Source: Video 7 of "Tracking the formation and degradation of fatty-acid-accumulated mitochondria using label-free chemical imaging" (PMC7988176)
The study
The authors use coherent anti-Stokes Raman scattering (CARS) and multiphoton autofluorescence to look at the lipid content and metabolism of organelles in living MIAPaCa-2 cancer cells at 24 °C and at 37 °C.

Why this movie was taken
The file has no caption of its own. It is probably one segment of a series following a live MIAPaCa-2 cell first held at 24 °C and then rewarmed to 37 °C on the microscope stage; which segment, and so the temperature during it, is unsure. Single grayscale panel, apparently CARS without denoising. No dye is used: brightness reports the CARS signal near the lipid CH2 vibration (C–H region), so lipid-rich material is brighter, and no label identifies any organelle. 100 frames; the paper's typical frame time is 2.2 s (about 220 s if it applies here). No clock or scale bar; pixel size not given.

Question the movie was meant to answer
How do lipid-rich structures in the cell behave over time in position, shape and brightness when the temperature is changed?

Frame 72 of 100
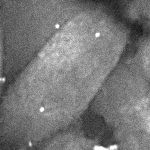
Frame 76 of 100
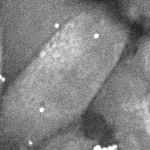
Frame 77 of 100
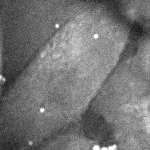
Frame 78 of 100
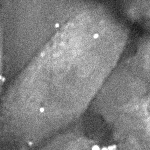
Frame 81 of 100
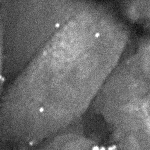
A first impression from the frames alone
The granular patch reorganises into a thin arc bordering a smooth, dim region. Seen in frames: the patch starts as a compact, spotty area (frames 1-17), becomes a beaded streak along the field edge (25-37), then a broad band (66-83). From about frame 85 it narrows into a curved arc that persists to frame 100, with smoother, dimmer material inside the curve. The notes describe local beading but miss this ordered change, which holds its shape far longer than the flicker around it. Established knowledge: mitochondria and ER often crowd around a nucleus or large vacuole, and their dense membranes give C-H contrast. Inference: mitochondria or ER may be lining up along a rounded boundary, or that boundary may be rising into the focal plane.

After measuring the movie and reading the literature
Shifting organelle cluster ends as an arc
In one cell at the edge of the picture, a bright unlabelled organelle cluster beside the nucleus changes over minutes into a thin curved strand next to a small dim spot, and the movie cannot tell whether the organelles moved or the focus slowly shifted.

The test that would decide this, a z-stack or organelle labels, does not exist for the movie, and the focus check that can be made is mixed. The conclusion is therefore that the arc is real but its cause cannot be told.

The evidence is one arc in one cell. Odd and even frames of 86-100 give the same trace within a pixel. The strand is about 5 px (1.1 µm) wide; its radius is uncertain, 12-30 px depending on the end points. Its contrast rises from about 0 to 25 grey levels, most steeply near frames 76-90, and lateral drift is below 0.5 px.

The first reader's account needs two changes. The dim spot comes first, at frames 36-50, ringed at 46-55 before the arc sharpens. And the arc is not unusually lasting: patch turnover is 0.69 here against 0.68-0.84 in the four other movies.

Videos 5 and 6 show the neighbour's nucleus at lower right, with the patch capping it, so this is a perinuclear organelle cluster; mitochondria or ER is inference. The arc lies 13 px, about 3 µm, from a strand that may be the nuclear rim, so alignment on the nucleus is unlikely.

Two readings remain close. Ordinary reshuffling (about 48%) fits the steady turnover and the late arc rise while the focus proxy falls (rho -0.74, frames 61-100). A focus or height change (about 42%) fits the whole movie: central-cell nuclear contrast tracks the arc (0.81) and the core (-0.81), and total patch brightness drops. Step-to-step changes are unrelated (rho 0.01), so the shared trend may be coincidence. Comparable strands are not common: 2 of 40 windows elsewhere, both in Video 4, so 'recurrent arcs' is not claimed. Video 9 duplicates Video 8, where the arc is no longer recognisable.

The paper follows four bright mitochondria in the central cell and says nothing of this patch. Dot positions place the movie at about 1320-1540 s, late in rewarming, between two panels of Fig. 4D. No temperature effect can be claimed: there is one cell and no constant-37 °C control.

The nearest opened paper, PMC6987131, describes small dim bodies contacting organelles in crowded perinuclear regions; perinuclear mitochondrial redistribution is also known (PMC12162348). What is left is a modest, unlabelled example.

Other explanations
R1. Slow focus change or axial movement of the cell brings a different layer into the section (about 42%). FOR: the central cell's nuclear high-pass contrast climbs from 6.8 to 7.7 between frames 1 and 75, tracking the arc (0.81) and the core (-0.81); the section differs from Videos 5-6; patch brightness falls. AGAINST: the proxy declines slightly after 75 while the arc doubles; the neighbour's own nucleolus contrast is only weakly related (rho=0.34, p=0.14). The proxy is indirect and from another cell.
R2. Organelles line up on the nuclear edge (about 5%). FOR: perinuclear site. AGAINST: the arc (y about 107) is 13 px above a second strand at y about 120-122, which may be the nuclear rim; a nucleolus-like body lies at y 136-148. Nuclear edge in this movie is inferred.
R3. A vacuole-like body appears and displaces organelles (about 5%). FOR: core precedes arc. AGAINST: the core stays slightly brighter than cytoplasm and its appearance also tracks the focus proxy.
R4. Noise or display artefact (under 1%): excluded by the odd/even split.

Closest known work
Nearest: PMC6987131 (opened, passages): label-free tomography of COS-7 cells; dark-vacuole bodies arise mostly in crowded perinuclear regions and interact with mitochondria and the nuclear membrane. Same: a small dim body among perinuclear organelles. Different: 3D data, other contrast and cells; our core is weakly dim and unproven. Left as new: only one unlabelled example in a CARS movie.
PMC7988176 (source, opened): same movie; patch not discussed.
PMC12162348 (opened, passages): Galectin-8 induces perinuclear mitochondrial redistribution and donut shapes; labelled, protein stimulus.
PMC5686174 (opened, passages): deep cooling disperses tubular mitochondria in HEK293; no arc.
PMC8802553 (not opened, search abstract only): cold-induced mitochondrial fission.

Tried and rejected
Skeleton ridge length was swamped by border ridges and missed the visible arc; replaced by the arc search, which finds it. First nucleolus contrast was contaminated by droplets; cleaner boxes used. The first arc fit included one column from another strand; refitted, which weakens the radius but not the time course. Carry-over into Video 8 tested, not found. My first view that focus could be largely discounted was withdrawn after a check.

